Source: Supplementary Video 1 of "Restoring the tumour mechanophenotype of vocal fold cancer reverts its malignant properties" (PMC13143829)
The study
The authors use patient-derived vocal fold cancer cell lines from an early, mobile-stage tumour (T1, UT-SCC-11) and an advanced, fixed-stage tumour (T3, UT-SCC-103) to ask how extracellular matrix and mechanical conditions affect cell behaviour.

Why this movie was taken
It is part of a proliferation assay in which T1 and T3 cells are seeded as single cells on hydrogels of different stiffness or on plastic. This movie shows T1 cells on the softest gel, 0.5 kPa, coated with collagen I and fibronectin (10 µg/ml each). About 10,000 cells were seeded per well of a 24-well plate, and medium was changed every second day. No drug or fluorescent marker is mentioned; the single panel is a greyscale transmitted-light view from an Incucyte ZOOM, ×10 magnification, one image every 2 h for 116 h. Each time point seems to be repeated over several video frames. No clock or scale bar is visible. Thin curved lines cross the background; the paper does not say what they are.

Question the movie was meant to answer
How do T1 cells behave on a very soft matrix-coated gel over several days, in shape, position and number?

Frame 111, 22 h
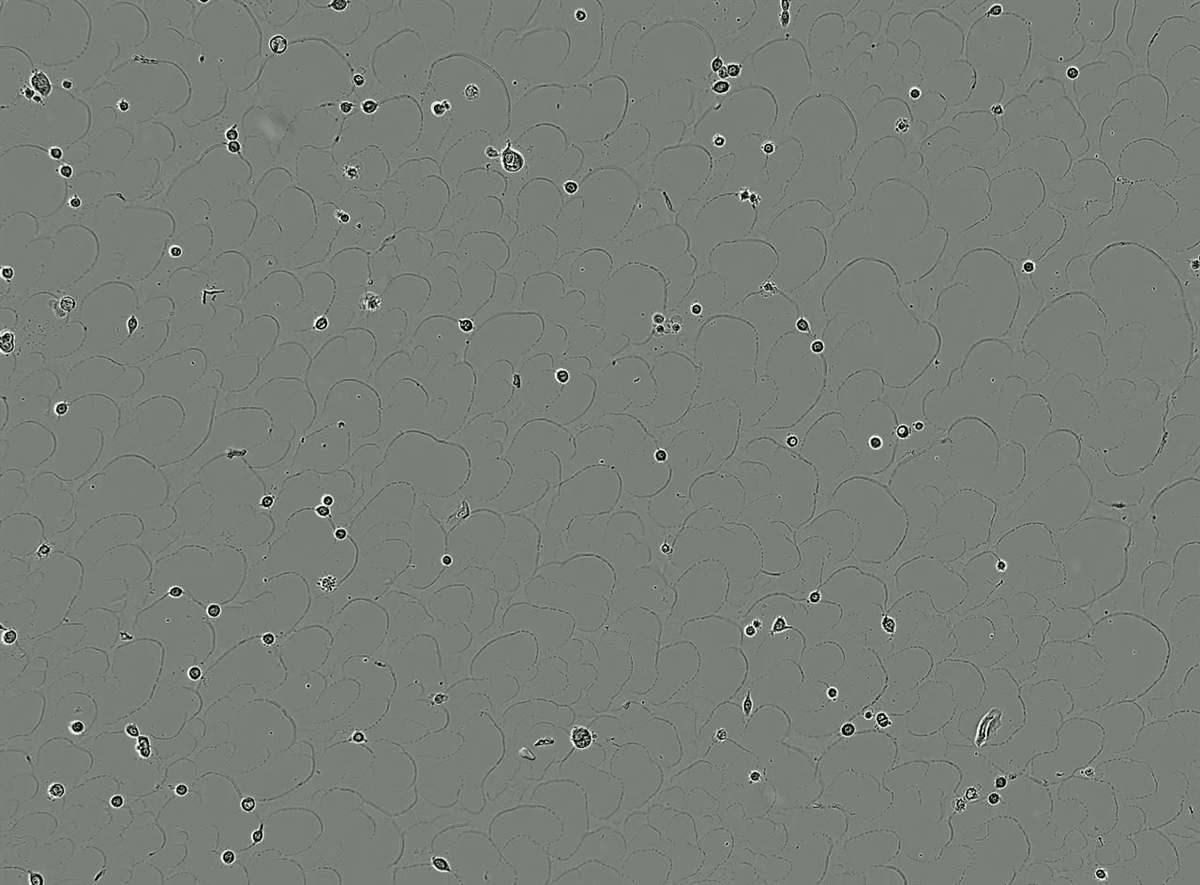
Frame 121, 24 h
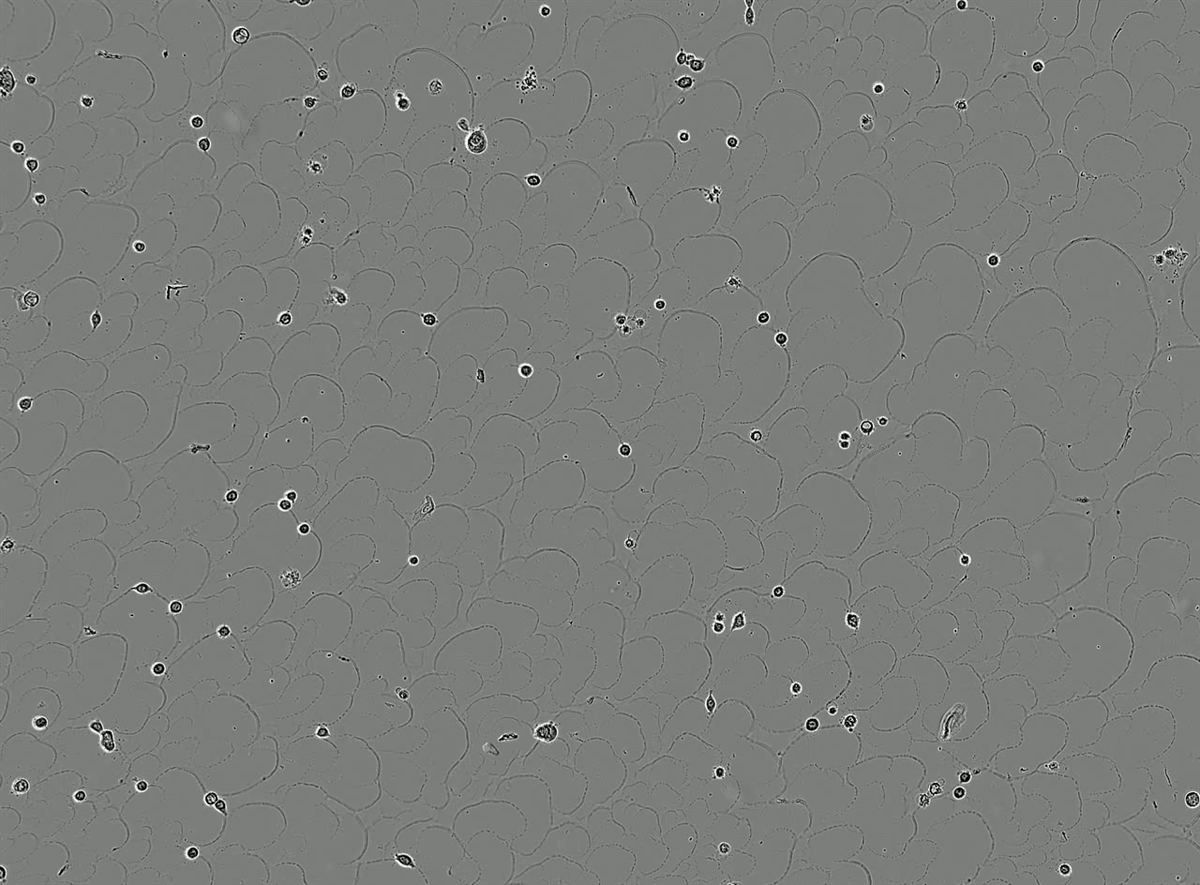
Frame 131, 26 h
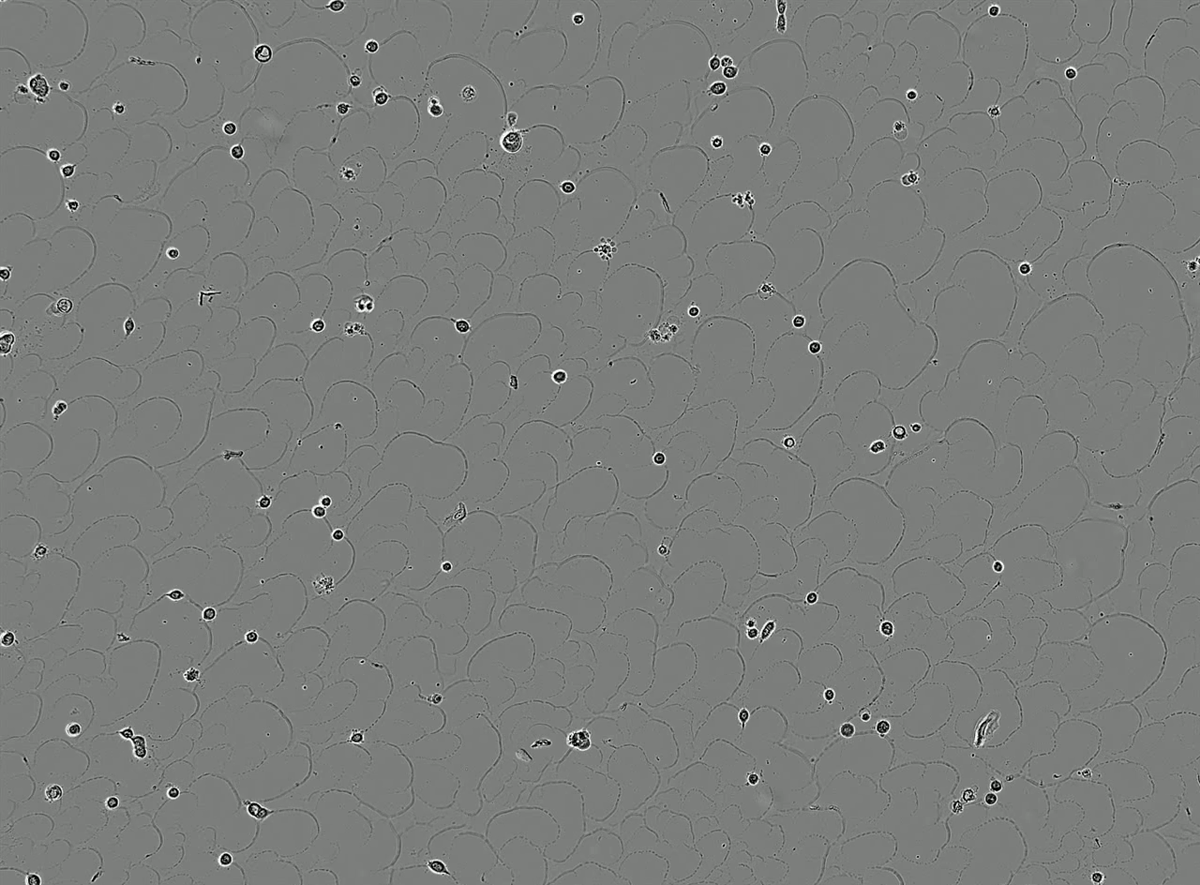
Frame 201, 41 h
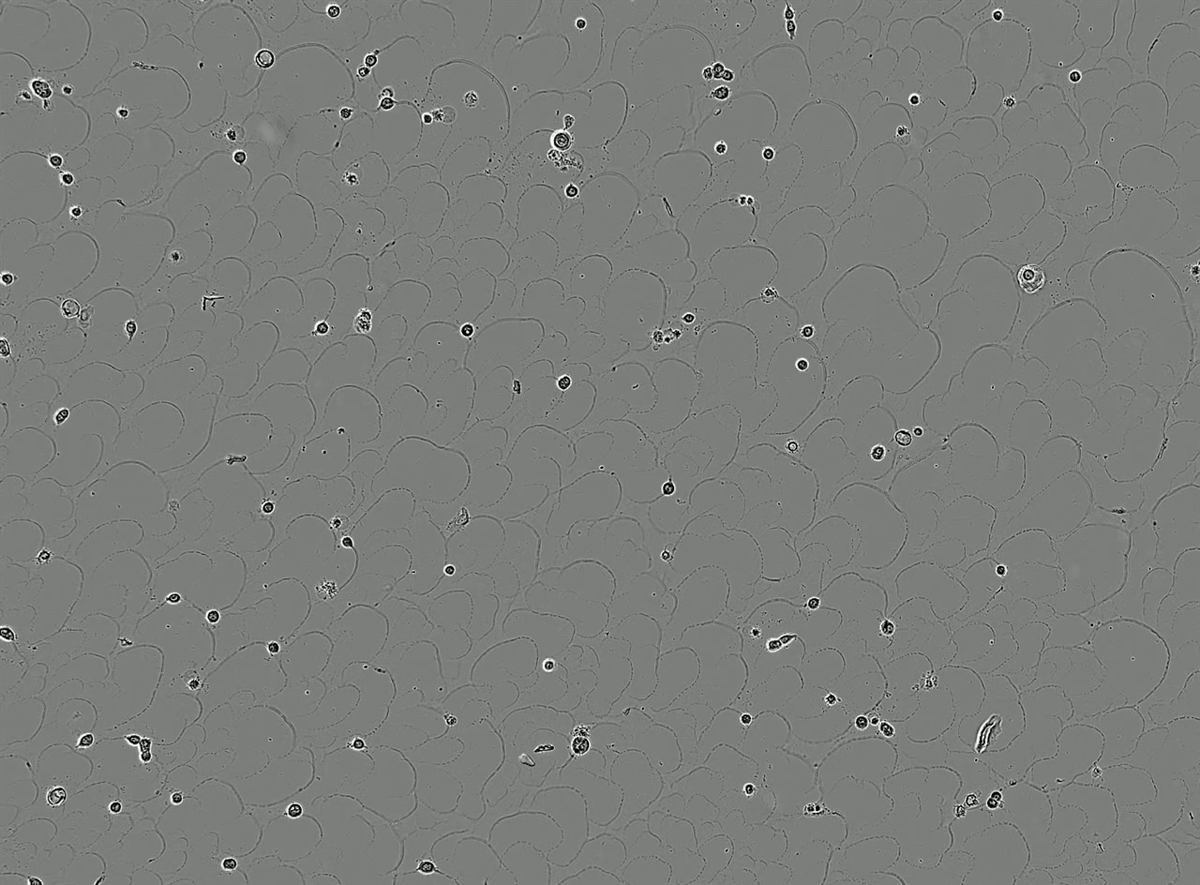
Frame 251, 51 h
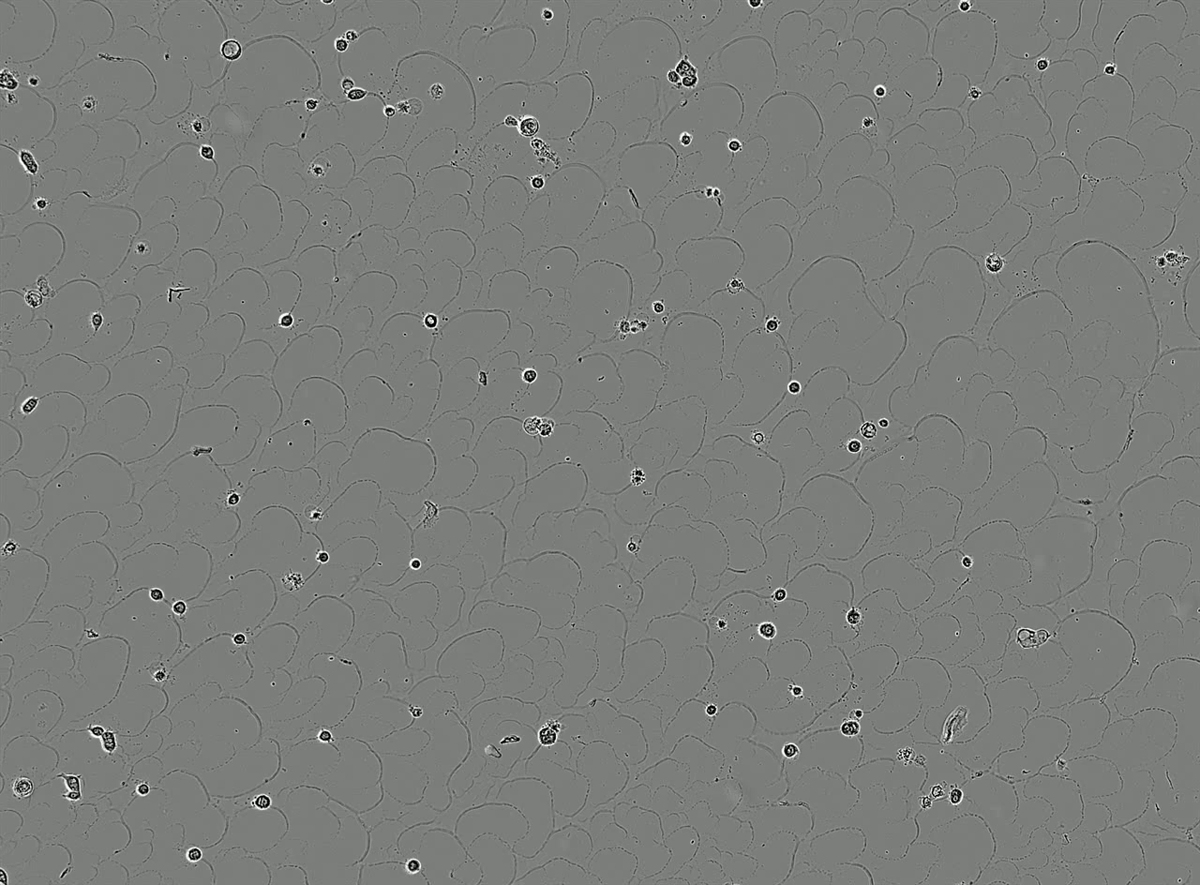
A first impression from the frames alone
A division-like doublet persists for hours, then returns to one body that survives to the end. Seen: this cell is single at 22 h, two touching bodies at 24 h, still two-lobed at 26 and 30 h, and one round body by 33 h. It remains compact and in place to 116 h. Inference: late cytokinesis failure giving a binucleate survivor is plausible. That would mean cells enter mitosis on the soft gel but cannot finish, which would explain flat numbers without a cell-cycle block. Established: low traction impairs the final separation of daughters in some adherent cells. Daughter compaction or entosis would look similar.

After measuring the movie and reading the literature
Divided cell on soft gel looks single again
On a very soft gel, one vocal fold cancer cell splits in two and about a day later looks like one round body that lasts to the end; the images cannot show whether this is two daughters pressed together or one cell with two nuclei.

The decisive test cannot be run: no nuclear or membrane label exists, so whether the final body holds one cell or two is untested.

What is seen is real. On the 0.5-kPa collagen-fibronectin gel, one T1 cell is a round body at 22 h and two equal touching bodies at 24 h. It closes by 26 h, re-opens into two spheres at 28 h, shares one outline with two internal lobes to about 44 h, and is round from about 46 h to the end. The two lobes hold about nine tenths of the mother's estimated volume, so this is a division-like split.

Five isolated cells in this movie make such a split. Three of five return to one outline, one stays a two-chambered oval for 90 h, one fragments, and none yields two separate survivors. Only one of five is a single-looking survivor; another returns to one body but dies at about 78 h. One T1 cell on soft Matrigel repeats the sequence. On plastic about nine doublets last one or two images and most then spread as two cells. The 50-kPa movie could not be scored, so a stiffness effect on gels is untested.

One outline need not mean one cell. Two unrelated neighbours share an outline from about 50 h; a T1 doublet and a T3 pair look single in one image and are two in the next. The paper shows a round T1 body with an internal actin line, on Matrigel. I therefore favour two compacted daughters, at about 55%.

Several measurements speak against that. The neighbour pair stays at aspect ratio about 1.2-1.45 and the two-chambered oval mostly at 1.4-2.0, while the target is 1.02-1.10. The reversals last 2 h; the target stays single-looking for 70 h through three plate shifts. Internal spots and mid-line brightness do not separate it from undivided cells.

Cytokinesis failure is thus a live rival, about 25%. It is known in fibroblasts on 1.6-kPa gels (PMC4571092) and in spheroids; the same visual ambiguity is stated for suspended cells (PMC3741384). What is new is only the appearance in this line.

The claim that failed division explains flat numbers is not supported: five splits among roughly 80 objects, frequent death, and a confluence readout. That such a readout could miss compact pairs is inference.

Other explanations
1. Late cytokinesis failure giving a binucleate survivor (about 25%). For: doublet for hours, then single-looking and round for 70 h; fibroblasts on 1.6-kPa gels fail at abscission with bridge regression; binucleate cells rise in spheroids with oscillating daughters. Against: no nucleus or membrane is visible; the 28-h re-opening and two-lobed phase to ~44 h also fit two cells; a sister case stays two-chambered. Untested: nuclear count, DNA content. An unsevered bridge inside a compact pair fits both readings.

2. One sister engulfs the other (entosis; about 10%). For: one daughter entering another is known; cell-in-cell-like bodies occur elsewhere in this movie; the late ring-and-dot look would fit. Against: lobes are equal, two similar lobes persist to ~44 h, no inner cell is seen degrading.

3. One daughter above the other, seen end-on (about 7%). Against: stays round through three plate shifts. Untested: no z-stack.

4. Chance arrival of a second cell (about 3%). Against: lobe volumes sum to the mother's, no cell approaches.

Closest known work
Nearest: PMC4571092 (opened, passages read): human dermal fibroblasts on 1.6-kPa fibronectin gels; ~23% fail cytokinesis after bridge formation and become binucleate; mesenchymal stem cells do not. Same: soft gel, lasting doublet, then one body. Differs: fibroblasts, nuclei stained.

PMC3741384 (opened, passages read): suspended cells with uncompleted cytokinesis stay bilobed; it states that in other cell lines the unseparated daughters quickly make close contact and look like one elongated structure in which the midbody is hard to judge. Same appearance and ambiguity. Differs: suspension, GD25 cells.

PMC5438690 (opened, passages read): cytokinesis failure and ~24-28% binucleate cells at spheroid surfaces.
PMC5505699 (opened, passages read): mitosis-linked entosis, including between daughters.
PMC3805547 (opened, passages read): SW480 carcinoma cells on soft films can complete cytokinesis; against a general failure.
PMC6702736, PMC5058720, PMC5823655 (not opened, listing only): adhesion-dependent abscission.

Left as new: only that the same appearance occurs in a vocal fold carcinoma line at 0.5 kPa (3 of 5 splits on this coating, 1 on Matrigel), cause unknown.

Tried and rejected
Internal bright spots to tell one cell from two: rejected; 6 of 8 tracked bodies show >=2 spots in 82-96% of frames, though those 8 are not all undisturbed single cells. Waist ratio and mid-line brightness: register the 24-h and 28-h doublets, but not the later state, and weakly for (381,563), where the value at its visible 30-h doublet is -1, so a null from it does not count. Areas in a check sometimes miss the halo; a check areas are used. Growth as evidence: target ~1.5x; bodies without a scored split or merger 0.87-1.38x, but two daughters and one binucleate cell predict the same. Halo brightness as a mitosis marker: no clear rise (206-230). Automatic split detection: 66 candidates, mostly shape change, death or neighbours, so sorted by eye. 50-kPa movie: cells could not be followed.

